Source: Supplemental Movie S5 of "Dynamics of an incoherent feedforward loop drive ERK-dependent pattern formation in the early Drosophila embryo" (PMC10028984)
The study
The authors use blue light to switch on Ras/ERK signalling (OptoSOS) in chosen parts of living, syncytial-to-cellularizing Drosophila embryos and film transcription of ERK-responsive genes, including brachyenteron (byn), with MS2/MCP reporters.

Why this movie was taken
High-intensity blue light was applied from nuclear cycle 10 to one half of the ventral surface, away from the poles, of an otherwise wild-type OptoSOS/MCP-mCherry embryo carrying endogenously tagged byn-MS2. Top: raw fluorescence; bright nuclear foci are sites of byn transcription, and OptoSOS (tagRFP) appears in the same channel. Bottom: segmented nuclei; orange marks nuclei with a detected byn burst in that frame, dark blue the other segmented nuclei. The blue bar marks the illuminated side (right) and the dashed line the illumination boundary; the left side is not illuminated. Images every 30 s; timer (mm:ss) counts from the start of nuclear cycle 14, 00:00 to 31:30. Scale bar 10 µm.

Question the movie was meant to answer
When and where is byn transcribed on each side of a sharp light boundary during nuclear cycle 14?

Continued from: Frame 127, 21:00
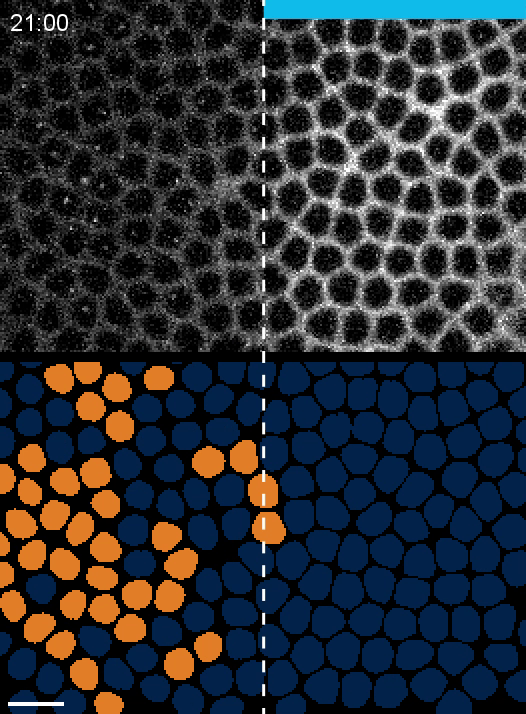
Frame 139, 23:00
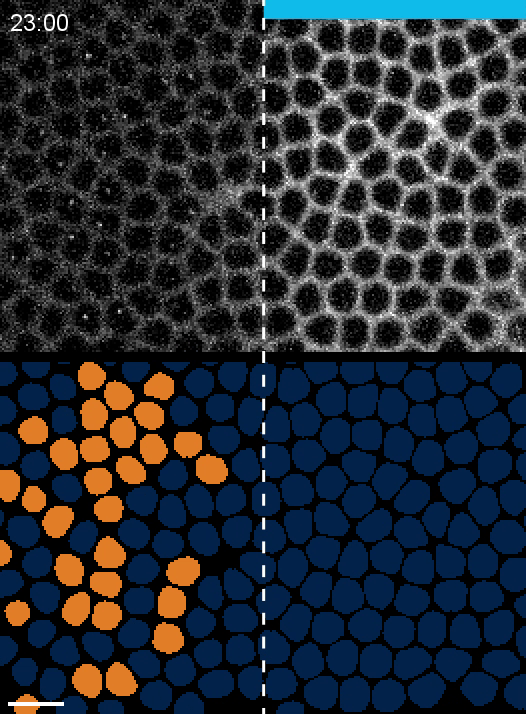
Lit nuclei have now held byn silent for two and a half minutes: none scores from 20:30 to 23:00, although all stay well segmented and the surrounding OptoSOS signal remains strong. This makes a simple gap between bursts less likely and fits a lasting block on initiation while Ras input probably continues, although weak spots could still be masked. byn mRNA made earlier may persist, because MS2 reports only nascent transcripts.

The unlit population shrinks unevenly, from 37–39 scored nuclei at 21:00 and 21:30 to about 31 at 22:00, 37 at 22:30 and 32 at 23:00. Boundary nuclei stop by 21:30, and those within about 8 µm of the light are silent from 22:00. This edge silence now spans three time points, so it is better supported than at 17:00. Nuclei more than 35 µm away thin out too, but only in the last 30 seconds.

In between, several nuclei 20–30 µm from the light that were silent at 21:00 now fire, some with clear MCP foci, so their silence was reversible. An activator window between repression and low activator remains plausible.

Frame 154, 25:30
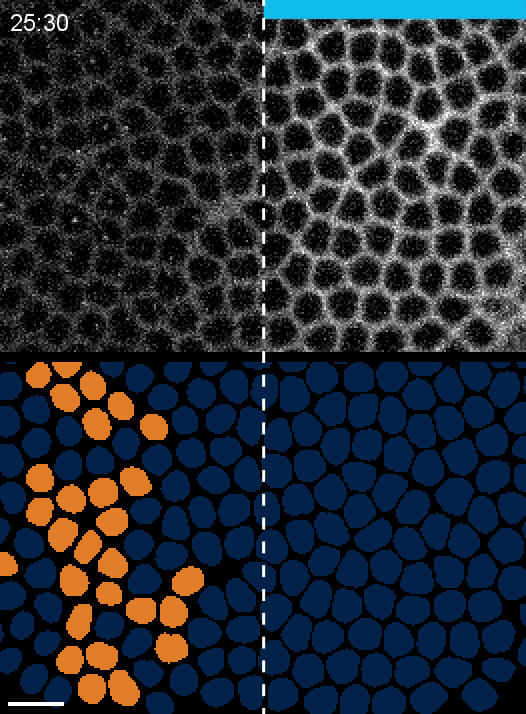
The unlit half is narrowing byn transcription into a stripe, mainly by losing its outliers rather than by a large overall fall. Scored nuclei vary between about 27 and 31 and end near 28. At 25:00 and 25:30 nearly all lie about 13–40 µm from the light, most in the outer part of that range, after several farther nuclei stop between 24:30 and 25:00. Stripe nuclei still exchange: three neighbours 14–17 µm from the edge variously drop out and resume, consistent with polymerase bursts. By 25:30 fewer bright MCP foci remain, so polymerase load per locus may be falling, though focus or bleaching could contribute.

The stripe fits repression near the light and too little activator farther away, but neither factor is visible.

The edge silence I described at 23:00 was not continuous: a few nuclei within 8 µm score between 23:30 and 24:30. One lit nucleus about 6 µm inside also scores at 24:30 only, without a convincing focus. Lit byn otherwise stays off.

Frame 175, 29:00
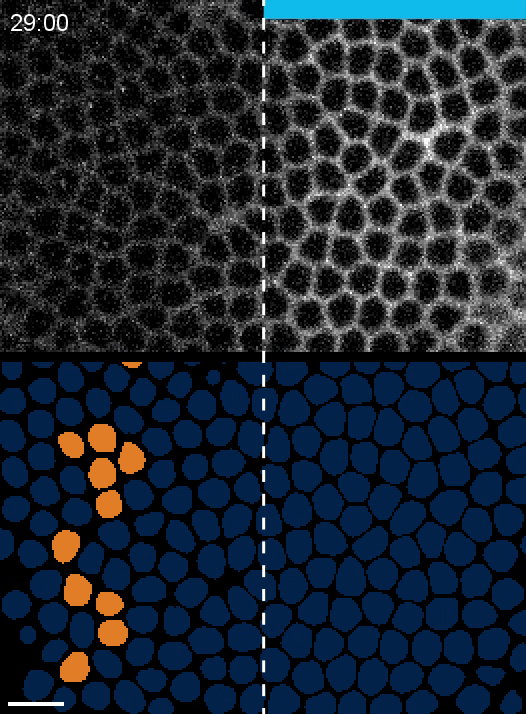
The unlit half is now shutting byn transcription down. After a brief rise to about 33 scored nuclei at 26:00, the population falls to 22, 17 and 14 by 27:30, partly rebounds at 28:00, then reaches about 11. The narrowing at 25:30 therefore preceded a large overall decline.

Both flanks lose activity. At 28:00 nuclei still score from about 16 to 44 µm from the light; by 29:00 only those about 24–36 µm away do. Within this core, two nuclei stay scored from 25:30, while several neighbours stop and restart, so initiation has become less frequent but not impossible.

Few foci remain and they are faint, suggesting fewer polymerases per locus. Activator may be decaying or repression spreading inward. Nuclear elongation during cellularization, focal change or bleaching could also lower detection: cytoplasmic signal in the unlit half drops by about a tenth over this interval. About 90 unlit nuclei stay segmented, however, so the fall is not lost outlines.

No lit nucleus scores, although surrounding OptoSOS signal remains strong, extending that half's near-complete silence.

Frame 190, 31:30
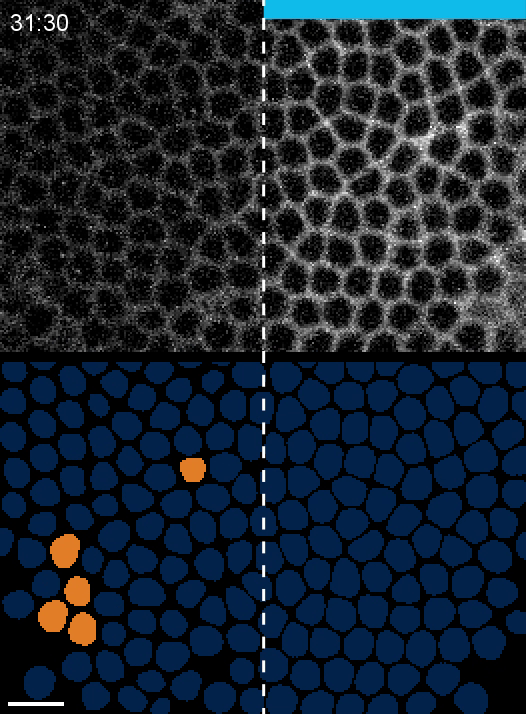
The unlit half is nearly finishing its byn shutdown. Scored nuclei first rebound from 11 to about 15 at 29:30 and 14 at 30:00, then fall steadily to 10, 7 and 5. The rebound spans about 16–40 µm from the light, so the narrow 24–36 µm core I described at 29:00 was not a stable limit. Four stripe neighbours scored at 30:30 are all silent by 31:00. The survivors are one isolated nucleus about 13 µm from the edge and four neighbours 32–38 µm away, two of them scored throughout.

Four of these five still show weak MCP spots brighter than most silent nuclei, so initiation is now rare but genuine at some loci. Focus or bleaching may lower detection, but the loss is not a fixed end to byn: in this study's embryos given low light, or high light only until cycle 13, about half of nuclei or more still fire at 31:30. Decaying activator would fit if these unlit nuclei received less than those embryos; repression spreading inward is the alternative.

No lit nucleus scores, despite strong OptoSOS signal. Overall, illuminated nuclei start byn early and lose it first; the repressor responsible remains unseen.

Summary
Light recruits OptoSOS, which activates Ras and ERK. At the poles, ERK relieves Capicua repression of tailless and huckebein; tailless responds to low ERK doses and huckebein only to higher ones [PMC13252119]. Tailless activates byn, while high Huckebein accompanies its exclusion. MS2 reports only nascent byn RNA.

Nuclei on both sides start byn within 90 seconds of cycle 14. By 05:30, about 32 lit and 46 unlit nuclei score, exchanging activity as expected for bursting. At 08:00 counts jump to about 60 lit and 67 unlit for one time point, but the added nuclei lack clear foci on both sides, so this is probably a detection artefact. Lit transcription then contracts to about 28 nuclei at 09:30, 8 at 12:30, 2–3 at 17:00 and none at 20:30; apart from one nucleus at 24:30, it stays off. Unlit transcription otherwise peaks near 60 nuclei at 06:30, stays around 45–58 until about 14:30, and by 17:00 lies mainly 10–40 µm from the light. It narrows further by 25:30 and falls to five nuclei by 31:30. An activator that spreads farther than a later-acting repressor would explain this, but neither is visible.

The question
Byn is transcribed transiently on the lit side and for longer on the unlit side. Lit nuclei fire mainly from 01:30 to about 12:00, about four-fifths of them within 30 µm of the boundary. Unlit nuclei fire out to at least 40 µm, increasingly in a band set back from the light, until about 30:00. The movie answers when and where clearly at tissue scale: 05:30 shows both sides active, 09:30 the divergence, 17:00 the offset band and 31:30 near-silence. Exact onset and single-nucleus timing are only partly answered, because early unlit segmentation is incomplete and OptoSOS background can hide or mimic weak foci. Dark embryos in this study show no byn here, so unlit firing still traces to OptoSOS. The molecular cause is not answered, and this is one embryo; the high-light panel of Movie S1 is a crop of its lit half, not a repeat.

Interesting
First, unlit nuclei about 40 µm away start as early as many near the edge. Activator may have spread during earlier cycles, or light scattered. Confidence is moderate for the timing, low for the cause. Light begun only in cycle 14, and live Tailless and ERK reporters, would separate these.

Second, shutoff is graded by distance. Sustained firing typically ends near 4 minutes beyond 40 µm into the light, 10–12 minutes nearer the edge, 13 minutes in the first 8 unlit micrometres and about 26 minutes at 24–40 µm. Repressor dose could set shutoff time. Confidence is moderate for the gradient, low for a stable silent edge strip, where nuclei flicker. Imaging Huckebein, huckebein mutants and varied light intensity would test it; a background-free reporter would test masking.

Third, late unlit loci fire intermittently with fainter foci, whereas the hindgut normally keeps byn on throughout embryogenesis [PMC7678101]. In this study, embryos given low light, or high light only until cycle 13, still have about half of nuclei or more firing at 31:30, so loss of ongoing light alone does not end byn. Activator reaching this half may be too little to last. Confidence is moderate for decline, low for mechanism. Bleaching-corrected burst analysis, Tailless imaging and a late light pulse on this half could test it.

